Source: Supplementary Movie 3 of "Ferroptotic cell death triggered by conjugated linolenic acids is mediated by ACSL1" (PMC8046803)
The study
The authors add plant-derived conjugated fatty acids, such as α-eleostearic acid (αESA), to cultured human cancer cells, mainly triple-negative breast cancer lines, and test how the cells respond and how this compares with other compounds.

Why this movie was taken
It is one of three matching time-lapses of BT-549 cells (a human triple-negative breast cancer line), each with a different compound: αESA, the GPX4 inhibitor ML162, or, here, the kinase inhibitor staurosporine at 0.5 µM, added at time 0 as a comparison treatment. It is a single panel of greyscale phase contrast microscopy with a 10x objective; there is no fluorescent marker, so grey levels reflect only the optical appearance of the cells. Images were taken every 10 min for 24 h at 37 °C, in wells overlaid with mineral oil. The clock at the lower left gives elapsed time in hours:min, from 00:00 to 24:00. There is no scale bar.

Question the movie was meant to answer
How do the shape and behaviour of individual cells change, if at all, over 24 h in staurosporine, and with what timing?

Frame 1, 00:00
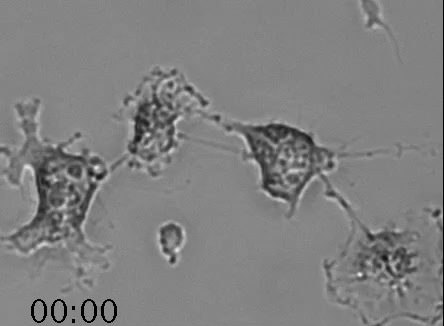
These BT-549 cells are mesenchymal-like breast cancer cells whose shape depends on kinase signalling. Actin polymerisation pushes out lamellae, integrin adhesions grip the dish, and Rho-kinase and myosin light-chain kinase drive the myosin that pulls tails in and keeps the cortex taut. Survival kinases also hold the mitochondrial death pathway in check. Staurosporine blocks many kinases at once. In other cells it relaxes actomyosin within minutes to hours, often leaving thin, branched arms, and later commonly triggers caspase-dependent apoptosis with shrinkage and blebbing. The movie tests whether and when each of these happens here.

At time 0 the main cells are attached and mostly spread. The leftmost cell extends broad protrusions around a thick, vacuole-containing body, its neighbour has a knobbly, ruffled margin, the central cell is compact with tapering processes, and the lower-right cell is flattened into a lamella so thin that it barely retards light. Slender processes bridge the neighbours; they could be retraction fibres, protrusions or both. The knobbly margin could be ordinary ruffling or a very early drug effect, since no pre-treatment frame is available. A small rounded body lies detached from the group, probably a cell fragment or dying cell. None of the large cells has collapsed into a rounded, fragmented corpse.

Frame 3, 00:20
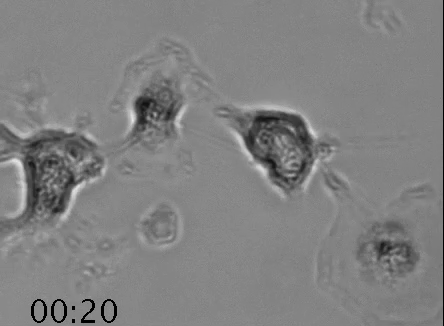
The cells stay attached while the leftmost cell's thick body begins to draw in, an early reshaping consistent with staurosporine disturbing actomyosin and adhesion signalling. Its lower body narrows and leans away from its neighbour by 00:20, though a faint strand still links them. Pulling in needs some remaining contractility or elastic recoil as adhesions release, so myosin is probably not yet fully relaxed; ordinary motility or handling could also explain it.

The focal plane shifts after time 0, so the fading of fine processes, the loss of the knobbly margin and the apparent smoothing and shortened tail of the central cell cannot be read as retraction. Faint outlines still surround the second and lower-right cells, showing that their thin lamellae persist while the thicker material lies near the cell centre. The small detached body also stays in place. No cell shows sustained blebbing or fragmentation, so there is no sign yet that apoptosis has reached its execution phase.

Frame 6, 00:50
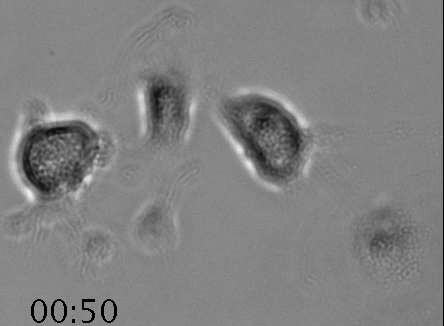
The leftmost cell gives up its spread shape within about 20 minutes, probably because its adhesions are releasing while its cortex can still draw inward. Its two broad arms still hold thick cytoplasm at 00:30, are hard to follow by 00:40, and by 00:50 the body is compact, with a thick rim and a stronger halo, as expected of a taller cell. Faint material at its base suggests that it remains anchored, so the arms may have emptied rather than detached. Inhibition of FAK and Src-family kinases could loosen its adhesions, with residual myosin tension or elastic recoil gathering the cytoplasm; normal retraction or early mitotic rounding is also possible.

A granular knob persists on its right flank. This could be ruffled cytoplasm or a few blebs, but blebbing has not spread across the surface, so apoptotic execution is not established.

The other cells cannot be judged as closely. Further defocus hides thin lamellae and gives the central cell a smooth teardrop outline and its neighbour a columnar one, so neither these outlines nor the fading lower-right cell demonstrates retraction.

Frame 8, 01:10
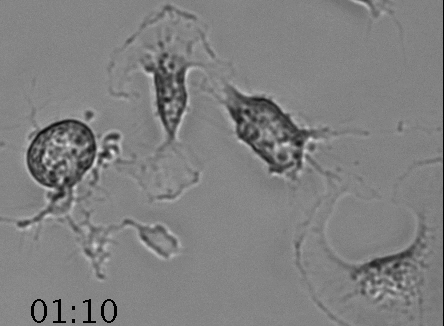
The cells are separating into compact bodies and thin, still-attached remnants, as expected if cytoplasm drains inward faster than adhesions let go. With the adhesive plane back in focus, the leftmost cell is nearly spherical, and between 01:00 and 01:10 its broad base narrows to a stalk rooted in branched processes. Its smooth rim shows no surface blebbing; the flank knob is a coiled, beaded process, so early mitotic rounding and drug-induced collapse both remain possible. Its arms have emptied and thinned, leaving anchored strands. The small detached fragment lies flattened and angular nearby, with a point drawn out toward these strands.

The second cell's body also tapers to a point, while thin lamellae persist at both ends.

In the lower-right cell, a smooth-edged, nearly enclosed gap in the lamella roughly doubles in width within 10 minutes, beside the granular cell centre. Endothelial cells open similar holes when RhoA is inhibited (PMC10959525), so weakened actomyosin support is a plausible but unproven cause here.

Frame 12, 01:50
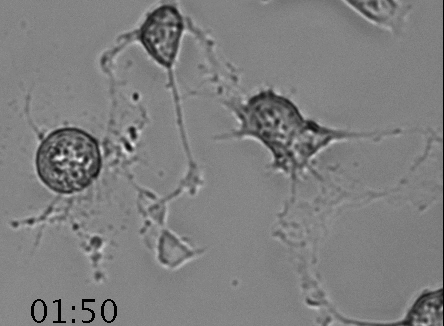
The cells lose most of their lamellae while their anchor points hold, leaving compact bodies tethered by thin, beaded strands. The second cell's lower lamella collapses into a slender tail by 01:30, its body draws away from that end, and its upper lamella is reduced to knotted strands by 01:50. The lower-right cell's gap was not an isolated hole but the start of a wider collapse: its body recoils toward the field edge by 01:20 and rounds up, leaving a taut tether and remnants of its former outline.

Loss of the actin network is a probable cause, with membrane tension beading the emptied strands and elastic recoil or residual myosin pulling the bodies in. Near-simultaneous collapse in three cells makes mitosis an unlikely general explanation, although there is no untreated control.

The leftmost cell absorbs its stalk and becomes a smooth sphere by 01:50. Dense beads lie on its abandoned strands, but no body blebs or fragments, so apoptotic execution remains unproven. The central cell lags, still broad and spiky.

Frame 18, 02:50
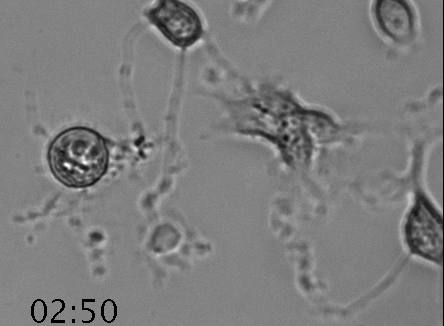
The collapsed cells have entered a quieter phase: they stay rounded and tethered while strands reorganise, and none divides or shows sustained blebbing or fragmentation. The leftmost cell remains a smooth sphere for the full hour, narrowing by only about 6%. A round internal structure, possibly a nucleus or vacuole, becomes clearer, but mitotic arrest is not excluded.

Tension among the remaining anchors still moves bodies. The lower-right cell shifts along its strands from about 02:30 and becomes a spindle by 02:50; its once-taut tether bows, so its pull has probably moved to the upper process. The second cell draws further from its lower anchor and its tail lengthens. The upper-right cell gathers into an oval body but keeps a frilled, attached tip, so it is only partway through the collapse. The small fragment present since time 0 trades its angular outline for a rounder one, beside a thin veil that appears at 02:30; its own spreading and retraction, or pulls from strands, could do this.

The central cell responds differently, losing its dome and becoming low and ragged. Defocus exaggerates this, but the sharper 02:30 view also shows flattening, consistent with weakened cortical tension while its adhesions persist.

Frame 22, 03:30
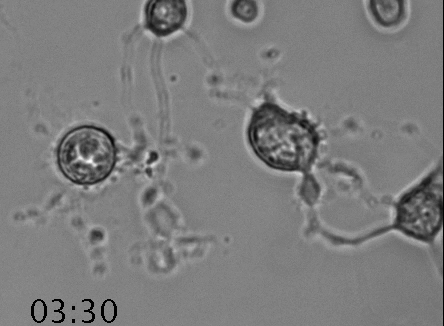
The central cell, slower than its neighbours, now collapses: its low, ragged body is still spread and full of vesicle-like granules at 03:10, withdraws its broad side by 03:20 and is a compact oval by 03:30. Its earlier flattening was therefore a delay, not a lasting alternative response. The speed suggests that its remaining adhesions gave way together, letting residual cortical tension or elastic recoil gather the cytoplasm. Cytoplasm left in its tail collects into a swelling. The knobs on its flank could be retraction stubs or small blebs, so apoptosis remains unproven. The upper-right cell drops its frilled tip and rounds in the same interval, and another small body, ragged at 03:10, is smooth and rounded at the upper field edge by 03:20.

The strands also link neighbours mechanically. A bridge to the lower-right cell's upper process breaks between 03:10 and 03:20, and that process swings away, as expected when an opposing pull is lost. That cell's bowed tether now appears continuous with the central cell's tail, and the loop shortens steadily as its anchors on the dish probably release.

The second cell rounds further on three strands, while the leftmost sphere is almost unchanged.

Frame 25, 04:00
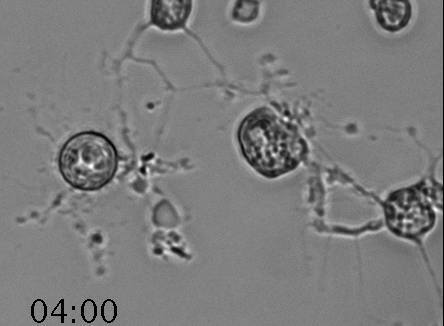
The central cell finishes shedding its adhesions: the neck to its tail swelling thins between 03:40 and 03:50, and by 04:00 the smooth body stands almost clear while the swelling flattens into a granular remnant. Cytoplasm is probably trapped once the neck becomes too narrow for it to drain inward. The flank knobs stay behind as a cluster of beads beside the receding margin, which favours retraction residues over body blebs, though apoptosis is still not excluded.

Strands keep rearranging under tension. By 03:50, the second cell's separate middle strand meets the left one at a branch below the body. Membrane tethers in other systems coalesce this way because it reduces surface area. The lower-right cell rounds and shifts toward the central cell as its lower tether shortens; kinks and fine downward fibres suggest that the loop remains pinned to the dish.

The leftmost sphere is unchanged. The bodies' coarser graininess partly follows focus, so it cannot be read as vacuolation or death.

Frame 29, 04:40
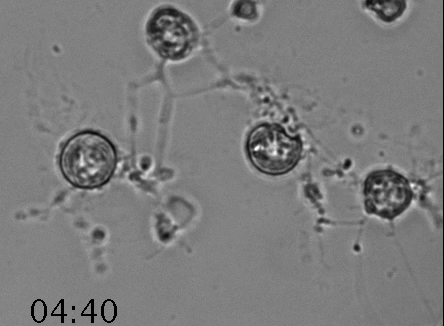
The cells complete their rounding as connecting processes thin, break into beads and transfer tension to fewer anchors. The central cell changes from an oval to a smooth, smaller-profile sphere by 04:30. Its notch beside the beaded residues persists at 04:40, probably where attached membrane still pins the cortex, although a surface vacuole could look similar. The smaller outline fits a taller cell and does not establish apoptotic volume loss.

The loop joining the central and lower-right cells comes apart. Its upper arm fragments into beads, while the thick lower arm thins sharply between 04:10 and 04:30 and leaves a thread, as its cytoplasm probably drains into the cell or nearby swellings. The lower-right cell shifts toward the central cell, with a bead remaining on its downward fibre.

The second cell's strands merge into a shared stem directly below its body as it moves toward them, supporting tension-driven coalescence. The leftmost sphere is unchanged. Fragmentation is confined to processes; no main body shows sustained blebbing or breakup.

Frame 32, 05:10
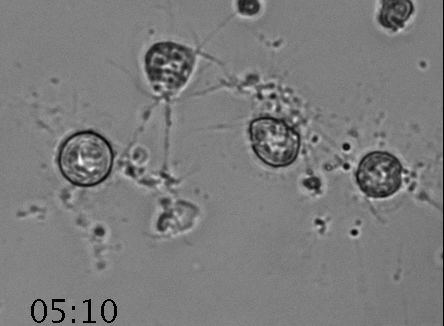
The second cell is reeled down onto its own anchors, while the lower-right cell loses its last local attachments and rounds fully. The second cell's body travels steadily along its stem, meets the branch point by 05:10 and tapers toward it, so the strands now radiate from its tip. The left strand, kinked at the branch until 05:00, swings into a diagonal, as expected of tethers shortening under tension. Another strand ties this cell to the small rounded body at the upper field edge. Dark spots in the second cell could be vacuoles or crowded organelles, but a focus shift also sharpens them.

The lower-right cell's corners smooth out as its side thread disappears, leaving isolated round beads, and its downward fibre slackens. This suggests that local pulls had held those corners.

The central cell had not settled as a sphere: its notch becomes shallow and its outline turns faceted, probably because remaining strands still deform a soft cortex. The upper-right cell looks lobed and knobbed, but the field edge cuts it off, so blebbing is uncertain. The leftmost sphere keeps a smooth rim but is now about 15% narrower than at 01:50, from further rounding up, loss of water, or both. No fully visible body breaks up.

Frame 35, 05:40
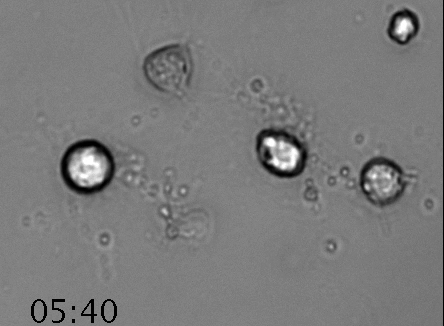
The second cell's tether network still shifts its load without bringing the body down. By 05:20 a short, thick stem again separates the body from its branch point, so the approach was not permanent. A side filament holds a beaded kink in the left strand, whose lower arm then bows by 05:30, consistent with slipping at its lower anchor. The lower-right cell's slack fibre instead straightens, so it has probably regained tension. The small body at the upper edge withdraws from view by about 05:30, its strand to the second cell still stretched toward it.

The small cell fragment changes from angular to rounded by 05:30, as its own cortex relaxing or the release of pinned corners might allow. The central cell opens a ragged notch on its free flank; a surface vacuole, local retraction or small bleb could explain it. The upper-right cell comes into view as compact and unfragmented, weakening the suspicion of blebbing.

The abrupt brightening and loss of strands at 05:40 come from defocus, not death. The second cell stays dim, suggesting it is flatter or at a different height from the rounded cells.

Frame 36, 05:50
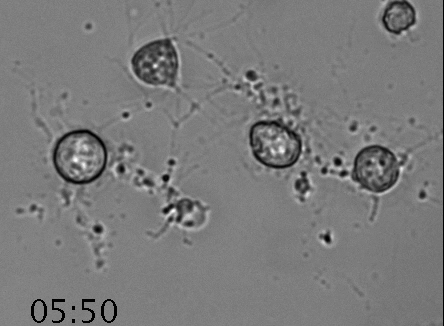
The cells mostly hold their shape over these 10 minutes. Refocusing restores the strands that faded at 05:40, confirming that they had not been lost, and the apparent shift of nearly everything is stage movement. The leftmost sphere keeps its smooth rim, so its cortex is intact, but it has lost almost a fifth of its diameter since 01:50. A rounding cell presents a narrower profile as it becomes taller, so this need not be volume loss; yet staurosporine shrinks other cells early in apoptosis through ion channels (PMC3901126), so slow shrinkage before execution is possible.

The second cell still hangs on a branched network, with a side filament holding the kink in its left strand. Its triangular body shows that local pulls still deform a soft cortex. The dark spots inside it recur, as noted at 05:10, which favours real crowded organelles or vesicles, though focus sets their contrast. Between this cell and the leftmost one, a bead now sits farther from its partner, so it has probably slid along their shared strand.

The central cell's free-flank notch is now shallow, arguing against a growing bleb. No body blebs or fragments: nearly six hours in, the cells have detached extensively without visible apoptotic execution.

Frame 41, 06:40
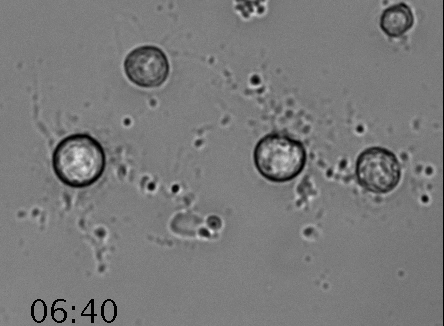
The second cell finally loses the tethers that were shaping it, and surface tension in its soft cortex rounds it up. By 06:00 its pointed lower corner has let go and the branched network no longer visibly reaches the body; the triangle then relaxes over about 40 minutes into a near-sphere. This supports the earlier reading that local pulls held its corners. The abandoned strand stays behind as a kinked, beaded thread, so some anchors outlast their link to the cell.

The central cell also rounds, though residues still flank its notched margin, and the lower-right cell's downward fibre disappears. The small cell fragment switches between rounded and pointed outlines within tens of minutes while dense granules shift around it, so it probably still has a working cortex, though tugging by strands could reshape it too.

A grape-like cluster shows at the upper field edge from 06:10, just where the small rounded body had withdrawn from view about 40 minutes earlier. It is probably that cell now fragmenting, which would make it the first death here; the transition itself was out of sight, so shed process material is not excluded. The fully visible bodies remain intact, without blebbing.

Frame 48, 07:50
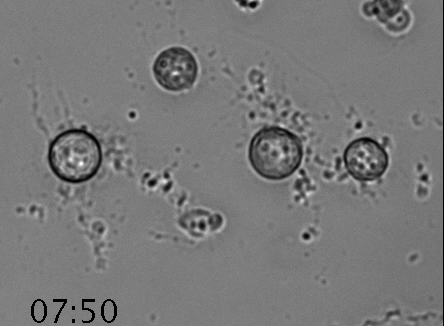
The upper-right cell enters visible apoptotic execution, the first body seen passing from intact to blebbing without leaving view. It is still compact at 07:00, carries knobs by 07:20, and between 07:30 and 07:50 becomes a cluster of large lobes. Caspase activation is the likely cause: in other cells caspases cleave ROCK1, and the contraction this drives is needed for forceful blebbing (PMC8087448). Staurosporine may dampen that kinase, and no caspase marker is present. This sequence makes the grape-like cluster at the upper edge more likely to be an apoptotic cell that died earlier.

Death is asynchronous, following collapse by hours: the other four bodies stay smooth. The central cell's notch smooths, but from 07:40 its thick rim loses contrast, possibly its first loss of dense cytoplasm or uptake of water. Round spots sharpen inside several bodies, possibly vacuoles or clustered organelles, though focus contributes. The second cell drifts toward the central cell from about 07:00, either floating freely or drawn by a faint strand.

The small cell fragment becomes angular, then granular and oval, so it is still being reshaped.

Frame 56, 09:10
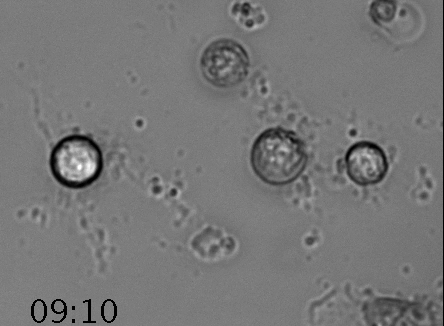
Staurosporine's effects are uneven between cells: two cells are failing while another still spreads. One lobe of the upper-right cell inflates by 08:20 into a large, pale blister with a dense granule inside, beside a compact dark body; its fainter look at 09:10 is defocus. Water entry through a failing membrane probably swells it while condensed contents stay aside, suggesting secondary necrosis.

The central cell also begins to swell. Its diameter grows by about a tenth between 07:30 and 09:10, its dark rim is gone, and from about 08:30 its contents crowd toward the side with the residues, leaving a paler half. This fits slow water entry rather than blebbing.

A cell entering at the lower-right edge advances a broad, ruffle-edged lamella until about 08:50, so actin-driven protrusion can survive eight hours of drug. By 09:10 that lamella is broken into strands around a dense granular body, resembling the earlier collapse.

The second cell drifts until about 08:40, then stops beside the central cell's residues, probably snagged; its rearranged internal spots suggest rolling. The leftmost sphere stays smooth.

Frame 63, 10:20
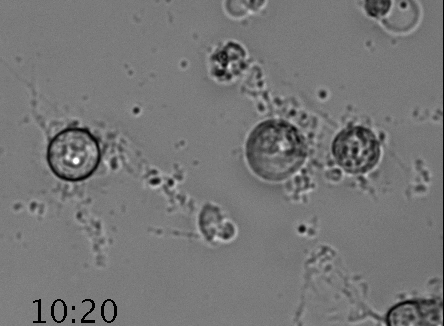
The second cell is the next to enter probable apoptotic execution, and it does so abruptly. It stays round, with dark internal spots, until 09:40, has shrunk by 09:50, and by 10:00 is a dense, knobbly cluster. Caspase-driven volume loss and fragmentation would explain this, although no marker confirms it. The lower-right cell changes too: from about 10:00 it broadens by nearly a tenth, loses its thick rim and becomes spotted, so it may be taking up water.

The central cell keeps swelling as its granular contents gather on one side of a pale body, which points to membrane failure rather than blebbing. The leftmost sphere remains intact.

The late-spreading cell goes only partly through the early collapse. Its body gathers into smooth lobes and its lamella thins to a mesh of strands, yet the far edge of that mesh advances again between 09:10 and 10:10, so actin can still push there after the body has rounded.

The upper-edge cluster gives way to a pale blister by 10:00, resembling the upper-right cell's course and supporting secondary necrosis; the upper-right envelope persists.

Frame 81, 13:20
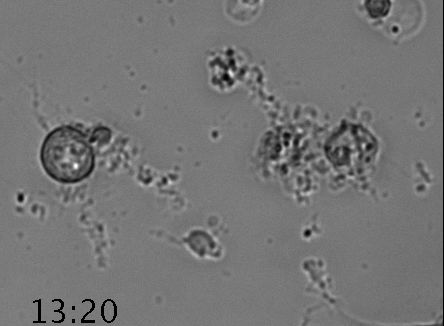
The central cell swells and then loses its envelope, the clearest lytic end so far. Until 12:30 it is a pale balloon, about a quarter wider than at 07:20, with its granular contents crowded toward one side, as expected if water enters through a failing membrane. By 12:40 the smooth outline is gone, leaving a granular residue, so hours of swelling end in rupture within about 10 minutes. No lobed stage preceded it, so necrosis secondary to limited apoptosis and a more direct lytic death both fit.

The leftmost sphere finally deforms after some ten hours: a corner at 11:50 becomes a bulge by 12:20 and a necked bleb by 12:50. The bleb's persistence suggests that membrane left a weak cortex without effective actomyosin retraction; the body remains whole.

The lower-right cell becomes angular and coarse, with a round body, possibly its nucleus, standing out by 12:40. It too has widened, by nearly a fifth since 09:40, so slow water entry is likely without forming a clear balloon. The second cell stays a compact granular corpse, and a dense granule wanders inside the upper-right blister, indicating fluid contents.

The late-spreading cell's body slips out of view by about 12:30, while its strand-like fan keeps extending and folding behind it.

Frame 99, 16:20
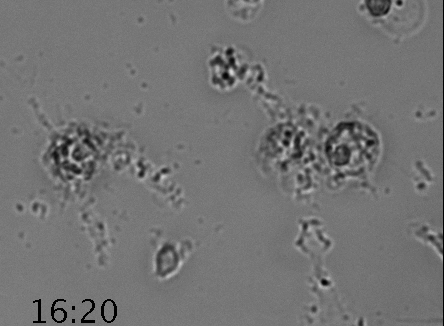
The leftmost sphere, the longest-lasting of the smooth-rimmed cells, dies by lysis. From about 13:20 it widens, and at 13:50 it still has a smooth rim, with its bleb paler and a dense granule at the neck. The bleb then merges back into the swelling body, which by 14:20 is a pale envelope roughly 1.4 times its earlier diameter around coarse contents, as expected if water enters and soluble protein leaks out. By 14:30 to 14:40 the envelope has vanished, leaving a residue that barely changes afterwards. The central cell ended similarly; prior caspase activation remains untested.

The lower-right cell keeps a distinct round body, probably its nucleus, while its outline widens slightly and rounds by 16:20, consistent with continued swelling.

The late-spreading cell's process remains active although its body is out of view. Its tip fans out at 14:20 and then advances toward the corpses, reaching a previously stationary dense granule that subsequently moves back toward the process base. Retrograde actin flow or membrane tension could carry it, suggesting that this cell retains motility after 16 hours. The small cell fragment also shifts and reshapes, by crawling or being pulled.

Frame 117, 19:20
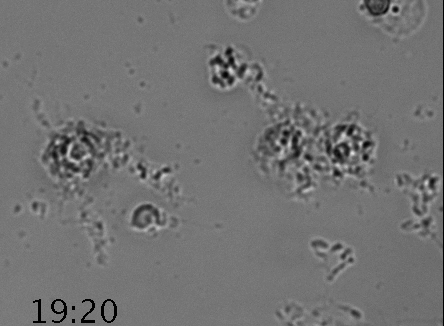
The lower-right cell finally lyses, the last of the rounded bodies still enclosed. Its smooth outline breaks between 16:40 and 16:50 and a granular residue is left by 17:20. It had widened by about a quarter since 09:40, so a slow uptake of water probably preceded rupture here too. The round body, probably its nucleus, persists but is smaller and less distinct by 19:20, so its contents may be leaking or degrading.

Processes from a surviving cell still remodel. A smooth cell body shows at the right edge from about 17:20 to 18:10 with the lower process's stalk running to it, so this is probably the late-spreading cell, alive and rounded. Its lower process thins into parallel strands, forms a new fan by 18:50, then becomes a knobbly mesh whose stalk is hard to see at 19:20. A second process at the right edge reaches a patch of debris by 17:50, which then seems incorporated into its spreading, granular tip. That tip too becomes a knotted mesh. Actin-driven protrusion evidently continues, but probably lacks stable adhesions or contractile support.

The small cell fragment travels steadily toward the leftmost corpse while nearby residues stay put, a thin fibre trailing behind it by 19:00. It may be crawling, since enucleated cells of other types can still polarise and migrate (PMC7500557), or it may be pulled.

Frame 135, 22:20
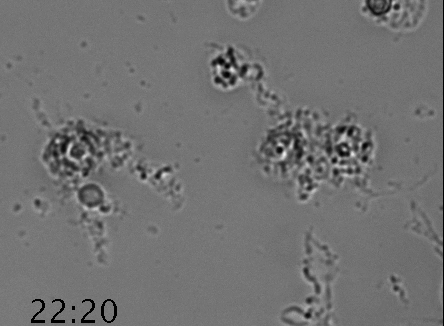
The corpses have become inert residues, while attached processes and one cell fragment still move, so motility outlasts the death of most cells here. The right-edge process lengthens from 19:50 and reaches the lower-right corpse by about 20:20. By 21:20 it is drawn into a thin strand with a small loop at the corpse, its tip bunches at 21:50, and by 22:20 the main arm has pulled back, leaving a fine thread there. Actin probably drives the extension, and tension or adhesion failure the withdrawal. The lower process, joined to its base by a stalk again visible from 19:30, forms a tall loop at 20:40, shortens by 21:00, sends out a filament at 21:20 and re-forms a knobbed, then pointed, tip.

The small cell fragment alternates between angular, tailed and oval shapes as it reaches the leftmost corpse by 21:20, then skirts its margin and rounds up. This favours crawling over passive drift, though a tether could still contribute. The upper-right blister keeps its envelope.

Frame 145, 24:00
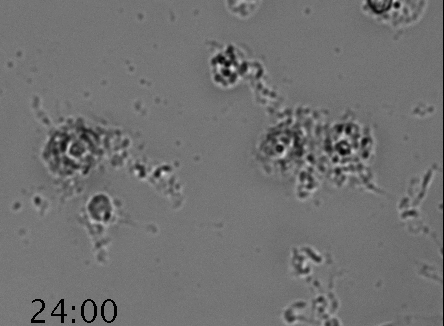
The surviving processes keep probing and withdrawing to the end, while the corpses stay inert. The right-edge process reverses its retreat by 22:40, forking beside the thread left at the lower-right corpse. A thick, knotted bridge joins them by 23:10, but it thins by 23:40 and has parted by 24:00, leaving a tapered stub on the corpse. Actin probably drives each advance; weak adhesion and membrane tension probably undo it. The lower process likewise cycles from point to rounded loop to frame, ending as a curled tip on sparse beads.

The small cell fragment leaves the leftmost corpse along its residue trail and becomes slightly smaller in outline, while a dense granule shifts around or within it. Slow crawling remains likely, with towing possible.

Over 24 hours, then, most followed cells collapsed within about four hours but died much later and asynchronously, from about 6 to 17 hours. Death took blebbing, condensed or ballooning forms, while one late-collapsing cell was apparently still active at the end. Staurosporine thus separates shape loss from death here; the molecular route remains untested.

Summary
BT-549 cells hold their spread shape by balancing actin-driven protrusion and adhesion against cortical tension, which depends on kinases that staurosporine inhibits. The leftmost cell gathered by 00:50, while others emptied their lamellae through 01:50, leaving bodies tethered by beaded strands. The central and upper-right cells rounded between 03:10 and 03:30. Residual myosin tension or elastic recoil probably drew in the cytoplasm as adhesions failed, and persisting strands kept pulling on soft bodies until about 06:40. The leftmost sphere narrowed by about a fifth between 01:50 and 06:00, through further rounding, shrinkage or both.

The rounded bodies stayed intact for hours before dying one by one. A small cell at the upper edge was probably fragmenting by 06:10–06:40. The upper-right cell blebbed at 07:20–07:50, then ballooned; the second condensed at 09:40–10:00; the central cell swelled from about 07:30 and ruptured between 12:30 and 12:40. The leftmost sphere swelled and lysed by 14:30–14:40, and the lower-right cell, after slow widening, by 16:50. Blebbing and condensation suggest apoptosis; ballooning suggests membrane failure, possibly secondary. A cell that collapsed only at 09:10 probably kept extending processes until 24:00.

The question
Staurosporine exposure is followed by two changes separated by hours: early collapse and rounding, then asynchronous death. All five main cells were rounded or compact by about 04:00 (compare 00:00 with 02:50, 03:30 and 05:40) and visibly dead by 17:20. The 10:20 frame shows the asynchrony, with a smooth leftmost sphere beside a condensed second cell and a swelling central cell; at 24:00 granular residues dominate.

The movie answers clearly for these individual cells, but only partly for the drug's effect. In the companion αESA movie the two main cells stay spread for about 18 h, so handling alone is unlikely to explain collapse within four hours. Still, few cells are seen, one spread late, focus varies, and there is no untreated control, pre-treatment view or death marker. Apoptosis is likely for some cells but unproven.

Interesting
1. A small fragment beneath the leftmost cell, already separate at 00:00, reshaped repeatedly from 01:00 and travelled to and along the leftmost corpse between about 16 and 24 h, long after whole cells had died. It may be a crawling cytoplast; enucleated cells of other types can migrate (PMC7500557). Movement is certain; crawling is moderately likely, with towing possible. Nuclear and F-actin live labels, plus cutting nearby strands by laser, would test this.

2. The lower-right cell's lamella opened a smooth gap by 01:10 before wider collapse. This could mean that weakened actomyosin lets thin cytoplasm dewet from the dish, as in endothelial tunnels when RhoA is inhibited (PMC10959525). I have low to moderate confidence. Actin and myosin imaging, with a Rho-kinase inhibitor alone, would test it.

3. Neighbouring cells ended differently: the second condensed, while the central, leftmost and lower-right cells widened and lysed without a lobed stage. Fibroblasts whose ROCK1 resists caspases die without blebbing, in a necrosis-like way (PMC8087448), so staurosporine's own block of contractile kinases could turn apoptosis into ballooning; varying caspase activation would also fit. The difference in form is certain, the cause unknown. Caspase-3/7 and membrane-permeability reporters, with a caspase inhibitor, would separate these.

